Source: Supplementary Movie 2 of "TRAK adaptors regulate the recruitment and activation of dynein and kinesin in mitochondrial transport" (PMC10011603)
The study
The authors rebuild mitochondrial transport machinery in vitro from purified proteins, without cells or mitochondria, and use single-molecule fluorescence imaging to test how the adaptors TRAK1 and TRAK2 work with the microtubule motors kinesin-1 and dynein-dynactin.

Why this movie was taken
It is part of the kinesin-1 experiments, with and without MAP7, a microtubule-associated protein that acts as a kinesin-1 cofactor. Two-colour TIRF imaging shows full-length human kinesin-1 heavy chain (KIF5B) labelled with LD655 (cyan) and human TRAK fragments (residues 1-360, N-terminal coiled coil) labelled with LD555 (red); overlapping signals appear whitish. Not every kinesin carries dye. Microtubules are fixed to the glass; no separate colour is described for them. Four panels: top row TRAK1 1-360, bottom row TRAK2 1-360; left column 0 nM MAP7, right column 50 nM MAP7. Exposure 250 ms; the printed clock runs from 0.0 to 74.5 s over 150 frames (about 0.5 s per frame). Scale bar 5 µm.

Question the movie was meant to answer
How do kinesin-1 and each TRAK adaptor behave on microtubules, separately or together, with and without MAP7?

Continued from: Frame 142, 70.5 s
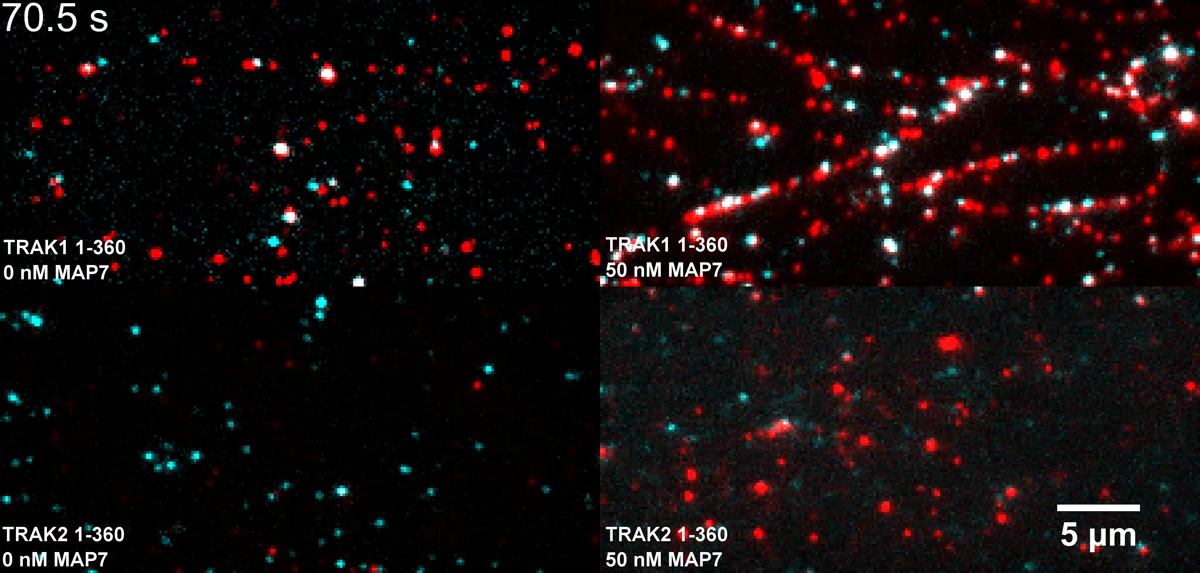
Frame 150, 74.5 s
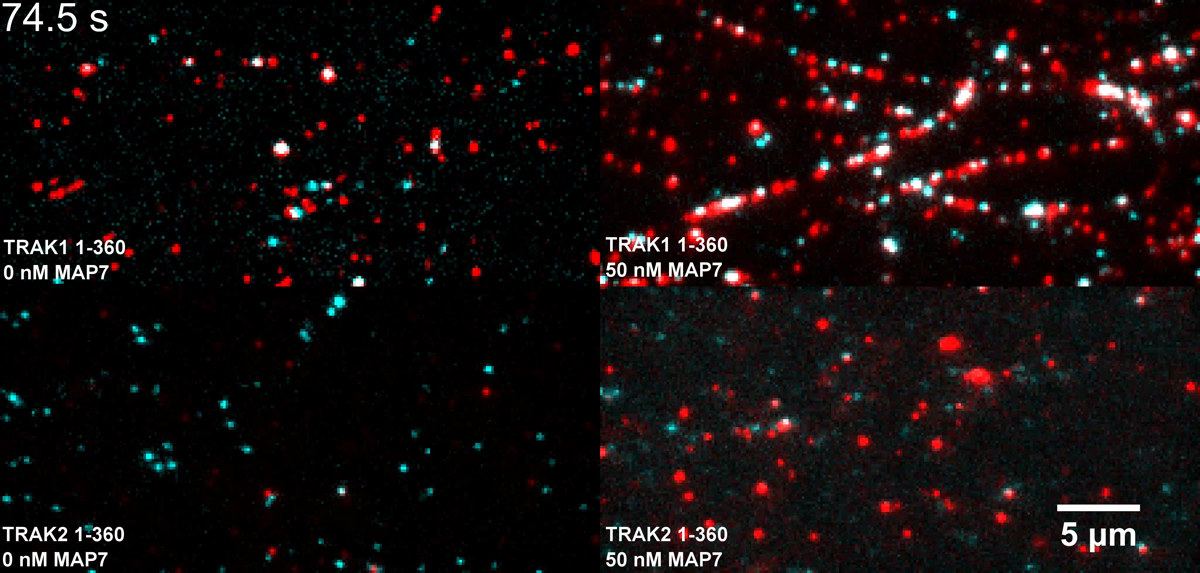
Kinesin-1 with MAP7 ends the movie still packing TRAK1 into queues. On the lower right track, a kinesin-rich cluster creeps about 1.9 µm in 4 s as its TRAK1 tail tightens behind it, so a jam can move as a slow convoy. At the upper end of the diagonal track, a string of complexes condenses by 72.0 s and then stays put. Farther right, proteins outlining a small loop become a dense co-labelled bar within about 1.5 s, probably because a loose microtubule segment shifted, as well as by stepping.

With MAP7, TRAK2 runs continue, one of about 4.7 µm in 4 s, and a large TRAK2 cluster appears by 73.5 s without a visible approach, consistent with landing from solution. Without MAP7, a bright kinesin walks about 1.1 µm without TRAK2. Without MAP7, TRAK1 also abruptly spreads over nearly 3 µm in the last frame, another candidate for lattice diffusion.

Overall, TRAK1 travels with kinesin without MAP7. Directed TRAK2 runs were abundant from the start with MAP7 and nearly absent without it, where only one clear TRAK2-kinesin run appeared. MAP7 probably acts mainly by promoting loading. Most TRAK2 carriers are undyed, but several labelled pairs confirm kinesin as a motor for TRAK2.

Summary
Kinesin-1 walks along fixed microtubules and can carry the TRAK coiled coil as cargo. MAP7, which binds both the microtubule and kinesin, changes how much adaptor travels. Without MAP7, kinesin carried TRAK1 on co-labelled runs (about 5.5 µm between 10 and 14.5 s), at roughly 0.4-1.3 µm/s. One complex slowed from about 1.2 to 0.5 µm/s; a faster one on the same microtubule caught it at 40.0 s, and the pair had stopped by 48.0 s. A TRAK1 row formed by 55.5 s but had largely gone by 70.5 s. With MAP7, TRAK1 was dense from the start; files filled, drained and queued behind stationary complexes, at similar speeds, and were still packing at 74.5 s. At about 59-61.5 s TRAK1 left one long path almost at once, probably because a microtubule shifted.

With MAP7, directed TRAK2 runs were abundant from the first seconds, typically near 1.1 µm/s and often exceeding 7 µm. Most showed no dyed kinesin, but several TRAK2-kinesin pairs moved together (4-11, 35.5-38.5, 43-50 s). Without MAP7, kinesin stepped throughout, almost always without detectable TRAK2; one pair travelled about 6.5 µm (48-58 s), and one TRAK2 spot wandered along a line from 26 s. MAP7 probably acts mainly by promoting loading.

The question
The movie largely answers the question. TRAK1 and kinesin move together without MAP7 (10.0-14.5, 28.5-40.0 s), and MAP7 accompanies much denser TRAK1 traffic (0.0, 25.0, 74.5 s). TRAK2 transport is common with MAP7 from the start (6.0, 21.0, 48.0-55.5, 64.0 s) and nearly absent without it, with one clear exception (48-58 s). Joint TRAK2-kinesin movement is therefore shown in both conditions, though labelled pairs are a minority with MAP7. In other work, 50 nM MAP7 relieved kinesin autoinhibition and raised run frequency and length (PMC8985661), which fits a loading effect. There is no kinesin-only panel, display contrast and protein amounts may differ between panels, and one field per condition cannot give landing rates. Tracks with dense TRAK1 are also too crowded to count runs reliably.

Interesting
TRAK2 runs with MAP7 were fast (median about 1.1 µm/s), whereas kinesins without MAP7 or visible TRAK2 had a median near 0.7 µm/s. TRAK2 runs with visible kinesin were slower, about 0.9. TRAK2 activates kinesin-1 in cell lysates (PMC8319186), so it might do so here once MAP7 loads it, but labelled motors could differ from undyed ones. Confidence is low, because MAP7 differs too. Test with fully labelled kinesin, with and without TRAK2, at fixed MAP7.

TRAK1 complexes queued behind stationary ones, and two complexes on one microtubule slowed along the same stretch, then stopped together (40.0-48.0 s). Halted complexes, lattice obstacles or microtubule ends could seed jams. Queuing is fairly certain; its cause is not. Test with labelled, polarity-marked microtubules and varied motor density. If jams also form on mitochondria-bearing tracks, they could limit delivery.

TRAK1 without visible kinesin shuttled back and forth and sometimes smeared over 2-3 µm in one exposure (21.0, 50.5, 74.5 s), and one TRAK2 spot wandered over 3-4 µm for nearly 50 s without MAP7. Both suggest lattice diffusion, which could keep adaptor near motors. In other work TRAK1 needed its C-terminus to bind microtubules (PMC7305210), and these fragments lack it, so inactive undyed kinesin may be the tether. Confidence in diffusion is moderate, and in its cause low. Test each fragment alone at faster frame rates, varying salt.

